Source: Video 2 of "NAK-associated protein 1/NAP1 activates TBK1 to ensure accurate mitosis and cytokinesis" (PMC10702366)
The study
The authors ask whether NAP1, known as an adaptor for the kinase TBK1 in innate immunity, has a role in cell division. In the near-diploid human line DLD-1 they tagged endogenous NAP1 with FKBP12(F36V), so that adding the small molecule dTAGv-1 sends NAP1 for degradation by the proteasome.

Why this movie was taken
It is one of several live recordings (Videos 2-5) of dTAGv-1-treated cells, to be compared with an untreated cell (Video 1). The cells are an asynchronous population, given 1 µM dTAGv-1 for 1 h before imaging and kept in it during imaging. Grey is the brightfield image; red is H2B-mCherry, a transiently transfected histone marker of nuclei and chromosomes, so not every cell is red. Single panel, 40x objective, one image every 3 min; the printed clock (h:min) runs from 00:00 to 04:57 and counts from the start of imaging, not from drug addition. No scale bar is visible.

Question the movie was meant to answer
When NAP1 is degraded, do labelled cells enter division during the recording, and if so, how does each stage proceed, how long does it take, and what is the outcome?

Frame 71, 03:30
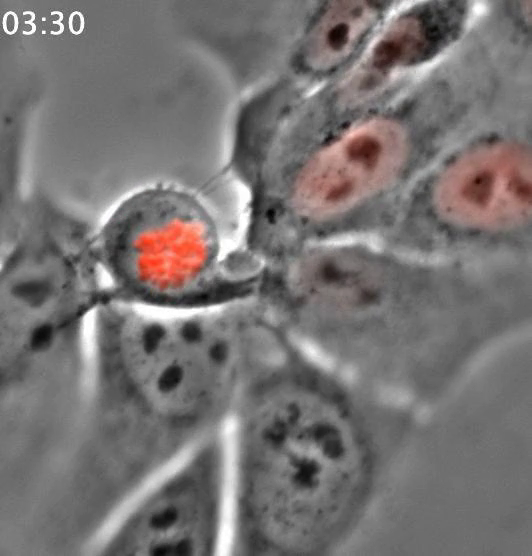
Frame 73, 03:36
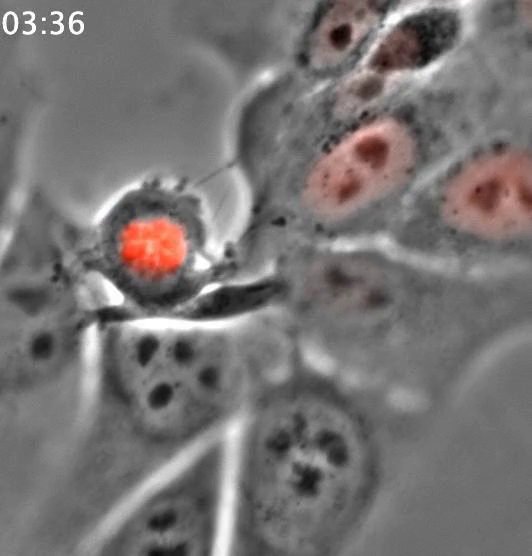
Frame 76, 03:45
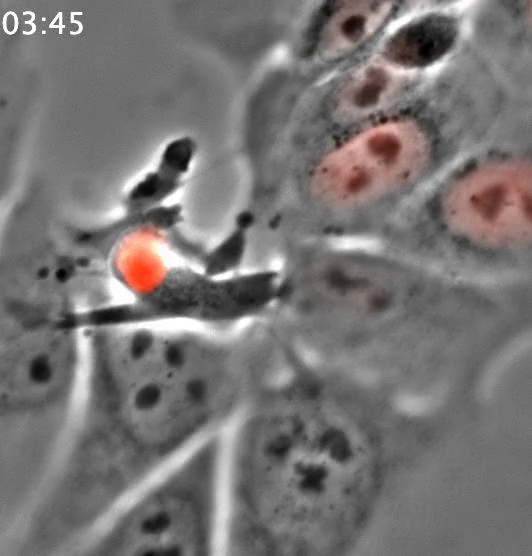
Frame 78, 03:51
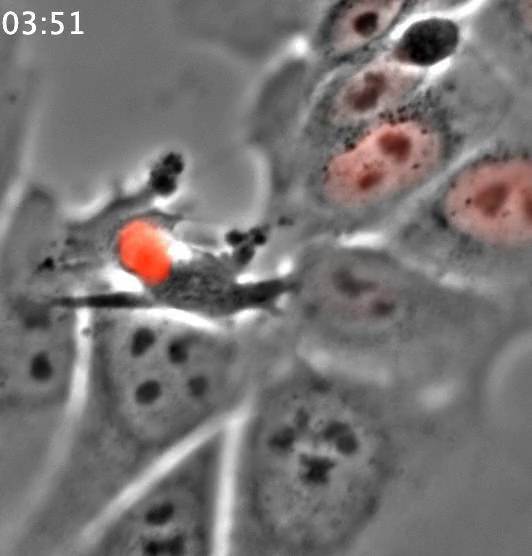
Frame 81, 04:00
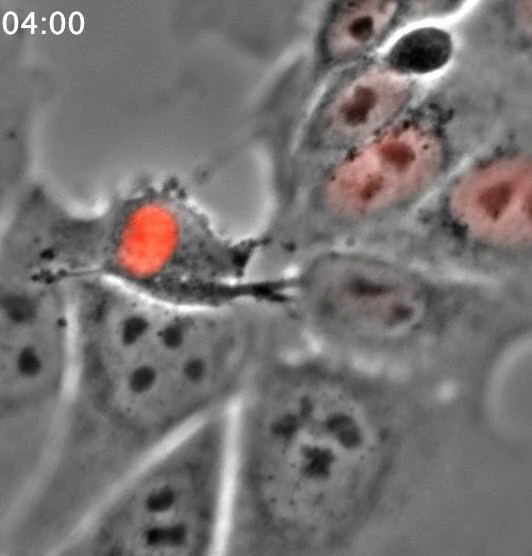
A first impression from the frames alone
The cell transiently parts its granular cytoplasm from its chromatin, like an abortive one-sided (monopolar) cytokinesis. Seen: about 03:27-03:30, while the chromosomes are still lobed, the cell body domes up around them and leaves a dense granular strip alongside. At 03:36 a bright gap partly separates the two. By 03:45-03:51 the smooth chromatin ball sits at one edge with little cytoplasm around it, and nearly all granules lie in the strip. By 04:00 the two parts are one cell again. Known: in other cells, forced exit from a monopolar state can drive contraction that buds off cytoplasm lacking chromosomes. Inference: the collapse may be a misplaced, regressing cytokinesis rather than generic blebbing. The notes call it unfocused contraction and report no furrow. The strip could instead be an adherent footprint left by a rounding body.

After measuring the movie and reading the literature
A failed division briefly squeezes cytoplasm off chromosomes
One cell leaving division without visibly separating its chromosomes changed shape for about half an hour, its cytoplasm pushed into several lobes and its chromosomes left at one edge, and then became a single cell again.

The tests that would decide this cannot be run on these movies: there is no tubulin, RhoA, anillin, myosin or membrane marker and no z-stack. The shape change is seen; its cause is not. There is one untreated cell and it does not slip, so dependence on NAP1 is untested.

What is seen, in 1 of 1 labelled mitotic cell of Video 2: after about three hours with a lobed chromosome cluster, the cell domes up at frame 70 and leaves a dark strip along its neighbour. Bright gaps open on both sides of the base. The neck narrows from 83 px at frame 72 to 35-38 px at frames 75-78 and does not close; it stays at about 80% of the chromatin ball's width, so it is mild. The chromatin becomes a smooth ball at one edge, from 3864 to about 2190 px, then returns to about 4000 px by frame 88 in one respread cell. The halo probably exaggerates the minimum.

The strip begins at the old cell margin, as a retracting body would leave it. It thickens from 16-18 to 35-37 px at one column between frames 71 and 75, so it is probably more than a footprint, although 22-25 px was already present at another column before. It rejoins the cell, so it is unlikely to be a neighbour.

An abortive one-sided cytokinesis is only partly supported. By eye, an upper and a right-hand lobe protrude together with the strip, and my automated counts neither confirm lobes nor show granules gathering below the chromatin. I favour unfocused exit contraction with one lobe held by old adhesions.

Across treated labelled cells with brightfield, 2 of 5 show the transient parting: this cell and the upper cell of Video 3 (3092 to 2243 to 4121 px). That second cell exits much earlier and from a plate-like mass, which argues against one shared monopolar cause. Another 2 of 5 cleave very unequally and 1 of 5 divides into similar halves. The untreated cell shows an ordinary furrow. The authors picked these videos to show defects, so the counts are not rates.

The paper plots slippage and unequal cytokinesis (Fig. 3 W, P) but does not describe this parting in the parts read. The nearest opened work shows furrowing without segregation in cells forced out of a monopolar state, with regression when Aurora B is inhibited. What remains is a spontaneous, probable example of that known behaviour in 2 cells.

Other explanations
1. True monopolar-type cytokinesis with a one-sided band that regresses: about 15%. For: paired notches and a narrowing neck for about 15 min, chromatin to one side; 2 of 5 treated cells complete a very unequal cleavage. Against: other lobes form simultaneously, the neck stays near 80% of the ball width, and the one repeat starts from a plate-like mass; spindle unknown.
2. Adherent remnant left by a rounding body, and little else: about 18%. For: the strip begins as the old basal margin and ends in retraction fibres (f69-81), and its thickness before f71 was already 22-25 px. Against: strip thickness rises from 16-18 to 35-37 px at x=240 within f71-75. It very probably explains where the strip forms even under the best explanation.
3. Strip belongs to another cell: about 4%. Against: it merges into the cell by f81-84 and the neighbour below stays intact; no membrane marker.
4. Early death-like blebbing with recovery: about 3%. Against: the cell respreads with a decondensing nucleus to f100.

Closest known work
Nearest: PMC3672163 (opened). HeLa cells held monopolar and forced out with a CDK inhibitor polarize and furrow without segregation; inhibiting Aurora B makes the furrow regress. Same: shape change at exit without segregation, then reversal. Differs: drug-imposed monopolarity and a real furrow. Left as new: only a spontaneous example, in 2 treated cells, without a spindle drug and without a demonstrated furrow. 
PMC5797227 (opened): monopolar cytokinesis as an established, induced assay without segregation. 
PMC544570 (opened): severed NRK halves contract only if they keep midzone structures; differs by surgery and segregated chromosomes. 
PMC4682058 (opened by keyword): TBK1 and mitosis; only introduction and localization passages were returned, with no such contraction. 
Abstracts only: PMC8490981, PMC6450912, PMC6274067. The original monopolar-cytokinesis papers were not found by the search.

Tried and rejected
Lobe counts (7-15 per frame, before and during the event alike) were swamped by specks of neighbours and do not support 'multi-lobed'; that rests on viewing. The fraction of dark pixels below chromatin showed no change with the event. Row-based neck width was unstable; gap-to-gap distance works only at f71-78. Chromatin texture barely changed (about 10 to 8), so smoothing rests on images and area. Blue and green channels carry halo and compression blocks over chromatin. The same neck measure was not run on the Video 1 furrow, a positive control that is missing; that furrow was only viewed. Searches for slippage with parting of cytoplasm found no close live precedent, weak evidence of absence.

